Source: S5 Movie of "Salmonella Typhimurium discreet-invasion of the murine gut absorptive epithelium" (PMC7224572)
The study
The authors compare how Salmonella enters cultured epithelial cell lines and the mouse gut epithelium, using bacterial mutants lacking particular secreted effector proteins, and several kinds of imaging.

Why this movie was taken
It is one of the live recordings comparing wild-type and mutant bacteria on non-polarized and polarized cells. Here polarized MDCK cells (dog kidney epithelium, grown 7 days in the dish) express LifeAct, which labels actin filaments (shown red). The bacteria are fluorescent (shown green) and lack the effectors SopB, SopE and SopE2 (ΔsopBEE2) but still have the effector SipA. They were added at about 500 per cell. Single panel, spinning-disk confocal, 60x objective. The printed clock (min:second) runs from 00:00 to 40:00 over 202 frames, so about 12 s per frame if evenly spaced. The white arrowhead marks a site chosen by the authors. The scale bar length is not stated for the movie; the matching figure uses 10 µm.

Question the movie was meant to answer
What, if anything, happens to the host cell's actin where these mutant bacteria meet the polarized cells?

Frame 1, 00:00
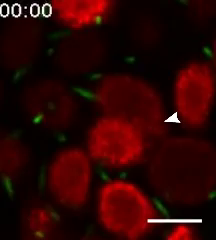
Salmonella is meeting the apical face of a polarized MDCK layer, where cortical actin and actin-cored microvilli support each cell's free surface. LifeAct outlines several cells as rounded islands with brighter, slightly grainy rims. The plane probably cuts their domed apical caps, so the dark gaps would be grooves between domes, lower-lying cells or cells with little LifeAct. The large differences between cells probably reflect mainly LifeAct expression and cap height, so actin is best compared within one cell over time.

From other work, Salmonella injects effectors through its type III secretion system (T3SS-1). SopE and SopE2 activate Rho-family GTPases, and SopB alters membrane phosphoinositides and contributes to GTPase signalling; together they drive Arp2/3-dependent ruffling. With all three missing, the test is what the remaining effectors can do, notably SipA, which binds, bundles and stabilizes actin filaments.

At this moment the encounter is under way without an evident host response. Rod-shaped bacteria lie in the gaps and against cell margins, though one plane cannot separate docked from passing bacteria. I see no clear ruffle or actin cup around them, and the authors' site, at the edge of a weakly labelled cell, shows neither an obvious bacterium nor an actin focus yet.

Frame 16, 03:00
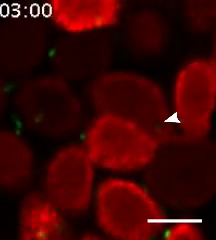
A bacterium has now docked at the authors' site, the first step toward effector injection. It first appears at 00:36, at the edge of the weakly labelled cell, and holds its place through 02:48, whereas most neighbours change position between frames, as swimming bacteria do. In other work, near-surface swimming lets Salmonella scan the cell surface until it stops at a topographical obstacle, especially the base of rounded cells, where docking can follow [PMC3406100]; the groove between caps here may favour such stops. Bacteria on another weakly labelled cell and at the brightest cell's margin also stayed put, so they were probably attached from the start.

No ruffle forms, but the docked bacterium overlaps a compact spot of LifeAct from its first frame. Only part of this can be induced actin: the cap edge was already slightly brighter there before it arrived, and bacteria lying free in the gaps carry a weaker apparent LifeAct signal of their own. A clearer overlap lies on the patchy cell, where a bacterium low on the surface since 00:00 coincides with LifeAct at about twice the level of the free bacteria. Its arrival was not recorded and that cell's actin is grainy anyway, so cause cannot be assigned.

By 03:00 all caps look broader and smoother-rimmed together, and the marked bacterium dims. That fits focus moving deeper through the domes rather than cells spreading or bacteria entering.

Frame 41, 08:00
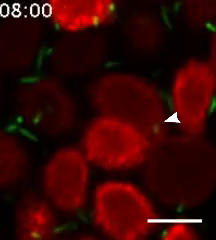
The epithelium is gathering more attached bacteria, yet its apical actin stays calm. The bacterium at the authors' site reappears at 07:12 and 08:00, after nearly vanishing around 03:48 when the caps looked broadest. It now returns as the caps look smaller and grainier again, so the plane has probably moved back toward the microvillar surface. This supports the earlier reading that its dimming was focus, not entry.

Stable docking has also increased on the brightest cell: one bacterium holds its lower margin from 04:12 and another its upper margin from 04:24. A further one settles beside the weakly labelled cell at the left from about 05:48. Other rods still come and go in the grooves.

About seven minutes after docking, the marked bacterium has some LifeAct overlap but no spreading ruffle. In polarized MDCK cells, wild-type bacteria that succeed in invading raise ruffles about 90 to 120 s after adhesion [PMC10018140]. Without SopB, SopE and SopE2, strong Rho-GTPase activation is probably missing. SipA could be working on actin locally beneath the bacterium, but the overlap may equally be ordinary cortex or microvilli, and injection itself is not visible.

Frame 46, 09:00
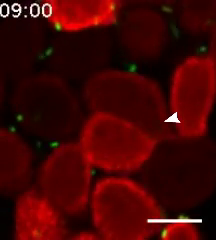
The epithelium still shows no ruffle, and the section now cuts deeper through its domed caps. Over this minute every cap broadens, its rim becomes a smooth cortical line and its neighbours nearly touch, as expected lower down, nearer to where the cells join. All cells change together, so this is focus rather than cell spreading.

The marked bacterium fades stepwise from 08:12 and is gone by 09:00, in parallel with the one on the other weakly labelled cell. Both probably sit high on their caps and have dropped out of the plane, though entry or detachment cannot be excluded while they are unseen.

Other bacteria are lodged lower, in the grooves. One holds the corner where three caps meet from 08:36, and the one at the brightest cell's lower margin sharpens. Around these, cortical LifeAct stays even, so close contact alone is not triggering an obvious actin response. Any SipA effect at the marked site cannot be judged in this plane.

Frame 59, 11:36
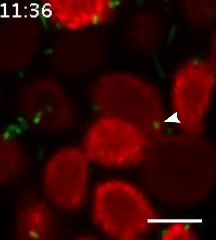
A bacterium is still held at the authors' site about eleven minutes after docking there, so its absence at 09:00 was probably loss of focus rather than detachment. It shows faintly at 09:48 and 10:24, vanishes at 10:48 when the caps broaden again, and returns by 11:36 as they shrink and turn grainy. It now lies about half a bacterial length farther along the cap edge than at 08:00, while the cells have not moved. It may have crept or pivoted while dim, though replacement by another bacterium cannot be excluded. The bacterium in the three-cap corner does the reverse, sharpening at 10:48 and nearly disappearing at 11:36. One therefore sits high on a cap and the other low in a groove.

The marked bacterium again overlaps a compact spot of LifeAct, but no more strongly than bacteria lying free in the gaps appear to. This overlap is therefore not evidence of SipA-assisted actin assembly. No ruffle spreads from it, as expected without the three missing effectors.

Several bacteria crowd the groove beside the other weakly labelled cell at 11:36; whether they have docked or are only passing needs later frames.

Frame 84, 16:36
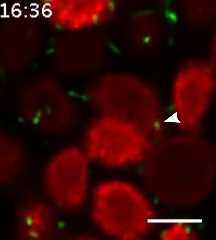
The epithelium keeps capturing bacteria one at a time while its actin stays local and calm. The marked bacterium holds its place more than fifteen minutes after docking. It overlaps a compact spot of LifeAct that neither spreads nor grows, and the overlap only slightly exceeds the apparent signal of bacteria in the grooves. A small focus of filaments bundled or stabilized by SipA remains possible, but the spot gives little support for one over ordinary cortex or microvilli.

Two more bacteria dock: one on a small, weakly labelled cap from 13:00, the other on the patchy cell from 14:48. The patchy cell's bright LifeAct patch was already there before this newcomer settled, so it did not induce it. The bacterium lower on the same cell, present since the start, still overlaps LifeAct more strongly than any other tracked here. It could lie under or within that cell's cortex, but one section cannot tell, and no ruffle surrounds it.

The crowd in the groove at 11:36 has dispersed by 12:24, so most were passing. Another bacterium skirts a neighbouring cap's margin at 15:00 and is gone by 15:48. Contact is therefore frequent, stable attachment much rarer, and neither triggers visible large-scale actin remodelling here.

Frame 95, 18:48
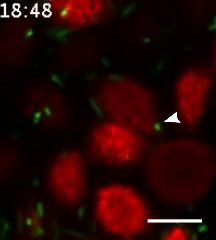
The marked bacterium stays anchored to its host cell, now about eighteen minutes after docking, and still draws no ruffle. At 18:48 every cap shrinks and turns grainy together, so the plane has risen toward the microvillar surface. There the bacterium remains distinct at the cap's edge but shows less LifeAct overlap than at 16:36, about what bacteria free in the grooves show. Part of the earlier overlap was therefore probably host cortex around the bacterium. A small SipA-dependent focus beneath it remains possible. Its visibility in this higher plane suggests that much of it is still outside the cell, though one section cannot prove that.

Another bacterium has settled on the weakly labelled cell at the far upper left, keeping its place from about 17:00. The bacterium on the small cap is still traceable, though dimmer, as that cap almost leaves the section, so it remains attached. Elongated bacteria continue to come and go through the grooves, so stable docking remains the exception among many contacts.

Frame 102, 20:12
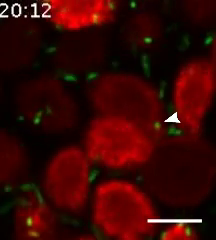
The marked bacterium remains docked more than nineteen minutes after arrival, and its host cell still forms no ruffle. The section is near its highest around 19:24 to 19:36, where the bacterium and the cap edge both dim. It then drops until the caps broaden with smooth rims at 20:12. Against its surroundings the LifeAct overlap is no weaker in the high section than in the lower one, so it mainly follows the bacterium itself. This gives no height for any actin focus and no sign of one growing.

The bacterium is more than twice as bright at 20:12 as at 08:00, although the caps look about equally broad. It may have settled lower on its host, perhaps starting to sink in. However, the bacterium on the other weakly labelled cell also brightens between these matched views, so a change in the height or shape of the caps could explain both.

The small cap's bacterium is faint at 19:36 and brightest at 20:12, so it does not sit right at the cap's top. On the far upper-left cell, the bacterium fades as the plane drops, as expected for one attached high. Two rods beside the marked site at 20:12 have only just appeared and may be passing.

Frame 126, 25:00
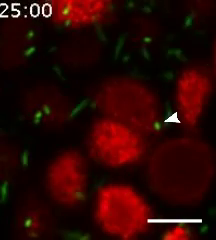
The marked bacterium is still anchored about 24 minutes after docking, and its host cell forms no spreading ruffle. Its compact LifeAct overlap varies without a consistent link to height. It is weak at 22:24 and again at 23:24, when the caps have shrunk and turned grainy, strongest at about 24:00 to 24:24, and back near the usual level by 25:00. The short peak stays bacterium-sized. A brief SipA-dependent focus could produce it, but so could a fold or ridge of the cap edge passing through the plane. Bacteria free in the grooves carry a weaker apparent LifeAct signal, so some overlap at the site probably comes from the bacterium itself.

At 25:00 the bacterium is bright in a high section. It therefore still reaches high on the cap, and the earlier hint of sinking is not confirmed.

Attachment is slowly accumulating elsewhere. The bacterium on the far upper-left cell returns in the higher planes, now with a second nearby that is clear at 22:12 and in the same place at 23:24. The pair on the other weakly labelled cell also persists, without evident ruffling. A bacterium overlaps the left cap's lower edge only at 25:00, too recently to call docked.

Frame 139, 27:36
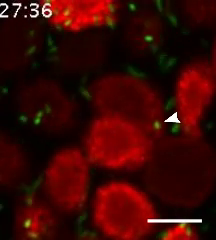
The marked bacterium remains anchored about 27 minutes after docking, and its host cell still raises no ruffle. In the highest plane, at 26:24, the bacterium is dim with almost no LifeAct overlap. When the section returns lower, from 26:48 to 27:36, the compact overlap reappears in the same place as the bacterium brightens, and it shows no clear growth. Bacterium and overlap thus come and go together. A small, stable SipA-dependent focus would fit, but so would the cap edge around the bacterium plus the weak apparent signal that free bacteria also show.

Neighbouring cells show the same contrast between lasting attachment and passing contact. The bacteria on the weakly labelled, patchy and small caps persist, and several now overlap the brightest cell's margin. The bacterium over the left cap's edge at 25:00 has gone by 25:24, so it was probably passing. The central cell's bright cortical ridge holds steady with no bacterium on it, a reminder that local LifeAct enrichment need not be an infection response.

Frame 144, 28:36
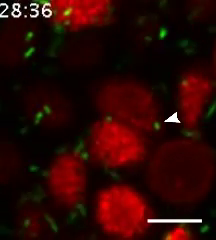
The marked bacterium remains anchored, about 28 minutes after docking, and its host cell still raises no ruffle. Its compact LifeAct overlap stays about the same size through 28:24, with none of the outward growth expected of Rho-GTPase-driven ruffling. By 28:36 all the caps shrink and turn grainy within one frame, so the plane has jumped up toward the microvilli. There the bacterium stays distinct and its overlap persists relative to the now dimmer cap edge. The overlap therefore travels with the bacterium across this change in height instead of marking a layer below it. A static SipA-stabilized focus, nearby cortex and the bacterium's own apparent signal all remain possible.

The jump also sorts the other attached bacteria by height. The pair on the far upper-left cell brightens, so it sits high, while those on the small and patchy caps dim, so they sit lower. The pair on the other weakly labelled cell stays clear in both planes. Rods in the grooves around the central cell keep changing position from frame to frame, so most are passing, and the cortex beside them shows no visible response.

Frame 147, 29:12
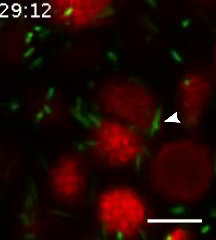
The marked bacterium holds its docking position through 29:00, and its host cell still forms no ruffle. At 29:12 a long bacterium lies across the site and hides it, so neither the docked cell nor any LifeAct focus can be judged there. The newcomer was not there 12 seconds earlier, when another rod lay just along the same groove, so it is probably a swimmer following the cell margin. Its length may partly be motion during the exposure, and it could also be two cells end to end. It brings no visible actin response.

The caps narrow again by 29:12 and their grain sharpens, consistent with a plane nearer the microvillar tips. More rods appear in this higher plane, including new ones beside the persistent pairs on the two weakly labelled cells and a cluster in the groove next to the central cells. Attached bacteria may act as obstacles that slow others, but whether these newcomers dock needs later frames.

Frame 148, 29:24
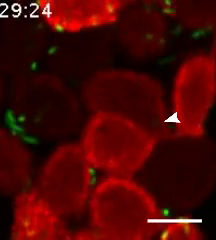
The epithelium has not remodelled in these 12 seconds; the section has dropped deep through the caps. Nearly all of them broaden together, and the tall ones change from grainy microvillar surfaces to smooth cortical rings that almost touch. The lower-left patchy cell now fills in with a grainy surface, so its apex probably sits lower than its neighbours'. Weakly labelled cells also appear in former dark gaps, supporting the idea that those gaps held low or dim cells.

At the marked site, the bacterium and the long rod over it are both out of view, leaving at most a faint trace. The host's rim there is even, with no LifeAct thickening, so any SipA-dependent focus must be shallow, confined near the bacterium's higher position. Loss of focus is likelier than sudden entry or detachment.

Two rods lie deep in the groove where three cells meet, against the left cell, and others cluster farther left. The cortex beside the pair shows no clear ruffle or cup, though this contact may be brief.

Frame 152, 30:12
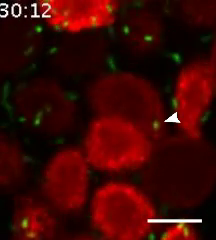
The marked bacterium is still docked more than 29 minutes after arrival, and its host cell still forms no ruffle. It is barely traceable through 30:00 in the deep plane, then returns to the same place at 30:12 as the caps narrow and turn grainier. That confirms loss of focus at 29:24, and the long rod that hid it has gone, as a passing swimmer would.

The compact LifeAct overlap returns with the bacterium and is still no larger than it. At 30:12 it is somewhat stronger than the apparent signal of bacteria in the grooves, so a small SipA-dependent focus fits, but so does the curved cap edge, whose cortex shows brighter spots nearby with no bacterium.

Attachment continues next to it: a second bacterium appears at the edge of the small cap at 30:12, beside the one there since 13:00, without a visible actin response.

In the three-cell groove, the two rods shift their arrangement by 29:36, then one stays in the corner at 29:48 and 30:00 before fading as the plane rises. The cortex beside it shows no cup. The cluster farther left has largely dispersed, so most of those bacteria were passing.

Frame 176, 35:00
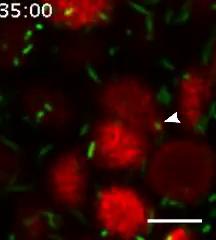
The host cell shows slightly more LifeAct at the docked bacterium, about 34 minutes after arrival, though it still raises no ruffle. The bacterium fades in the deep plane at 32:36 and returns to the same place by 34:12. From about 33:12 to 34:48 the overlap is a little stronger than in most earlier views, but the cap edge around it brightens too and a streak of LifeAct extends along that edge beyond the bacterium. A cortical ridge in the plane therefore explains it at least as well as filaments gathered by SipA. At 35:00 the plane is high and the overlap falls with the cap edge.

The bacterium also stays visible from 30:48 to 33:12 in sections with caps as broad as those in which it vanished at 09:00 and 10:48. It could now lie lower on its host, or the caps may have changed height.

A rod against the central cell, first seen at 34:00, offers a useful comparison: it overlaps LifeAct at 34:12 but not at 35:00, when that cap withdraws from the section. Its overlap was therefore probably cap edge. It holds its place across these views, so it may be docking.

Rods in the three-cell groove rearrange between 32:36 and 33:24 without an evident cup.

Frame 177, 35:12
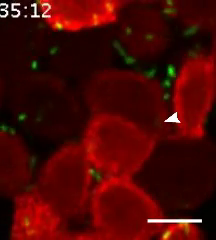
The epithelium has not remodelled in these 12 seconds. The section has dropped deep again, turning grainy caps into smooth cortical rings that nearly touch, too fast and too uniform for cell spreading.

At the marked site only a faint trace of the bacterium remains, and its host's rim shows no thickening. Whatever LifeAct overlapped the bacterium at 35:00 does not extend visibly down the cell's side. A shallow SipA-dependent focus remains possible, but this plane cannot test it, and loss of focus is likelier than entry.

The rod against the central cell has dimmed to a trace over that cell's rim, which now reaches its position. This supports reading its earlier overlap as cap edge rather than induced actin.

Deeper contacts are also quiet: rods lie in the three-cell groove and along the margin above the marked site without a visible cup or ruffle. The two bacteria that docked on the small cap by 13:00 and 30:12 keep their places within its broadened outline. They probably still sit on its low apex, though one section cannot tell surface from interior.

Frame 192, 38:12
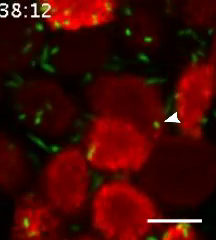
The marked bacterium is still anchored about 37 minutes after docking, and its host cell raises no ruffle. It returns faintly by 35:36 and brightens to 38:12, so its near-absence at 35:12 was loss of focus. The compact LifeAct overlap returns with it, stays bacterium-sized and only slightly exceeds what free bacteria show. A small, static focus bundled or stabilized by SipA would fit, but so would the cap's cortex.

Its depth has changed more clearly than its actin. From 37:36 to 38:12 it is bright in sections with caps as broad as those in which it was almost invisible between 04:00 and 11:00. Settling lower or entering the cell would do this. However, the long-attached bacterium on the other weakly labelled cell has also gained in matched sections, so a general change in cap height or shape is an equal explanation.

The rod on the central cell's margin has held its place since 34:00, so it is now probably docked. Its LifeAct overlap strengthens mainly as the rod itself comes into focus, without the adjacent cortex bulging, so induced actin is not needed to explain it.

In the three-cell groove, one bacterium keeps the corner through 37:12, then fades as the plane rises, leaving no evident cup. Many rods in the higher grooves still change position, so most contacts remain transient.

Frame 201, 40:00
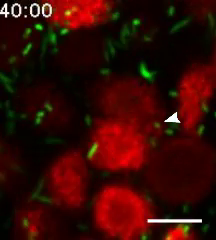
The marked bacterium ends the recording still anchored, about 39 minutes after docking, and its host cell has raised no ruffle. Through 39:36 it stays bright even with broad caps, with a compact LifeAct overlap no larger than itself; a separate LifeAct spot on the cap edge beside it carries no bacterium. At 40:00 the plane rises and the caps turn grainy; the bacterium dims and its overlap falls to the level seen on bacteria free in the grooves. Nothing here requires induced actin, though a small SipA-dependent focus is not excluded.

The rod docked on the central cell is more informative. It blends with the cortex in the lower planes, then stands out at 40:00 with little LifeAct overlap as that cap narrows. It probably lies largely outside the cell, so its earlier overlap needs no induced actin. The three-cell corner again holds a bacterium from 38:48 to 39:36 without an evident cup.

Without SopB, SopE and SopE2, attachment here persists without visible large-scale actin remodelling. Any SipA effect is local and unproven, and entry is not demonstrated.

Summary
Polarized MDCK cells present domed apical caps, with actin-rich cortex and probably microvilli, separated by grooves through which Salmonella moves. Most bacteria pass; a few dock, the step that from other work precedes effector injection. The marked bacterium was absent at 00:00, docked at 00:36 and was followed at its host cell's edge to 40:00, disappearing only in deep sections (for example 09:00 and 29:24). While dim between 08:00 and 11:36 it shifted by about half a bacterial length. A compact, bacterium-sized LifeAct overlap was there from its first frame and never spread into a ruffle. Most of the time it only slightly exceeded the apparent LifeAct signal of bacteria lying free in the gaps, with modest peaks in the first three minutes, near 24:00 and at 33:12 to 34:48. A bacterium low on the patchy cell, present from 00:00, showed the strongest overlap, again without a ruffle. Attachment accumulated elsewhere too: on the brightest cell from about 04:12, the small cap from 13:00, the patchy cell from 14:48 and the central cell's margin from 34:00. Without SopB, SopE and SopE2, strong Rho-GTPase activation is probably lacking, whereas SipA could still bundle or stabilize filaments locally. Repeated focus changes caused most apparent cap expansion and shrinkage, so these are not evidence of infection-driven remodelling.

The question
Partly answered. Docked ΔsopBEE2 bacteria raise no large, spreading ruffle in this field during 40 minutes: compare 00:00 with 11:36, 27:36, 30:12 and 40:00. Such a ruffle would have been visible: in the companion wild-type movie on polarized cells, one grows within about two minutes to more than twice the brightness of its cell. At the marked site there is at most a small, static LifeAct excess; local SipA activity, cortex, cap edge and signal from the bacterium itself could all contribute. In the companion movies the authors use an arrowhead for entry without a visible ruffle, and other work shows that this type of mutant enters HeLa cells without pronounced ruffles [PMC5023170]. This movie is compatible with that but does not demonstrate entry or SipA dependence. Those need z-stacks, an inside/outside stain, and comparison with wild-type and a mutant also lacking SipA.

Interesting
1. The marked bacterium becomes visible in ever deeper sections. Where the caps look equally broad, it is nearly absent between 04:00 and 11:00 but bright from 37:36 to 39:36. It could be settling lower or entering. The bacterium on the left weakly labelled cell shows a similar though smaller gain, so changing cap height is an equal explanation; confidence is high for the pattern, low for cause. Z-stacks with an inside/outside stain would test it.

2. One attached bacterium may be growing and dividing. On the weakly labelled cell at the left, a single body at 00:00 lengthens by about 40% and looks like two adjoining bodies by 16:36, still so at 40:00. Tilt or a second arrival could contribute; confidence is moderate. Faster z-stacks with a septum marker would distinguish them.

3. Docking looks uneven between host cells. The brightest cell carries one evident bacterium at 00:00 and several by 27:36, while the large dim cell beside the marked site shows few. Cap height, surface composition or arrested bacteria acting as obstacles could matter; in HeLa cells, rounded cells are preferred docking sites [PMC3406100]. Confidence is moderate for the pattern, low for cause. Counting docking against cap height and LifeAct level in many fields, with non-motile or adhesin mutants, would test this.

4. The right-hand cell's cap changes from an oval at 00:00 to a tapered outline by 08:00 and a waisted one by 27:36 and 30:12. This might reflect junctional tension or early extrusion, but focus contributes; confidence is low. Uninfected controls imaged in z with a junction marker would test it.

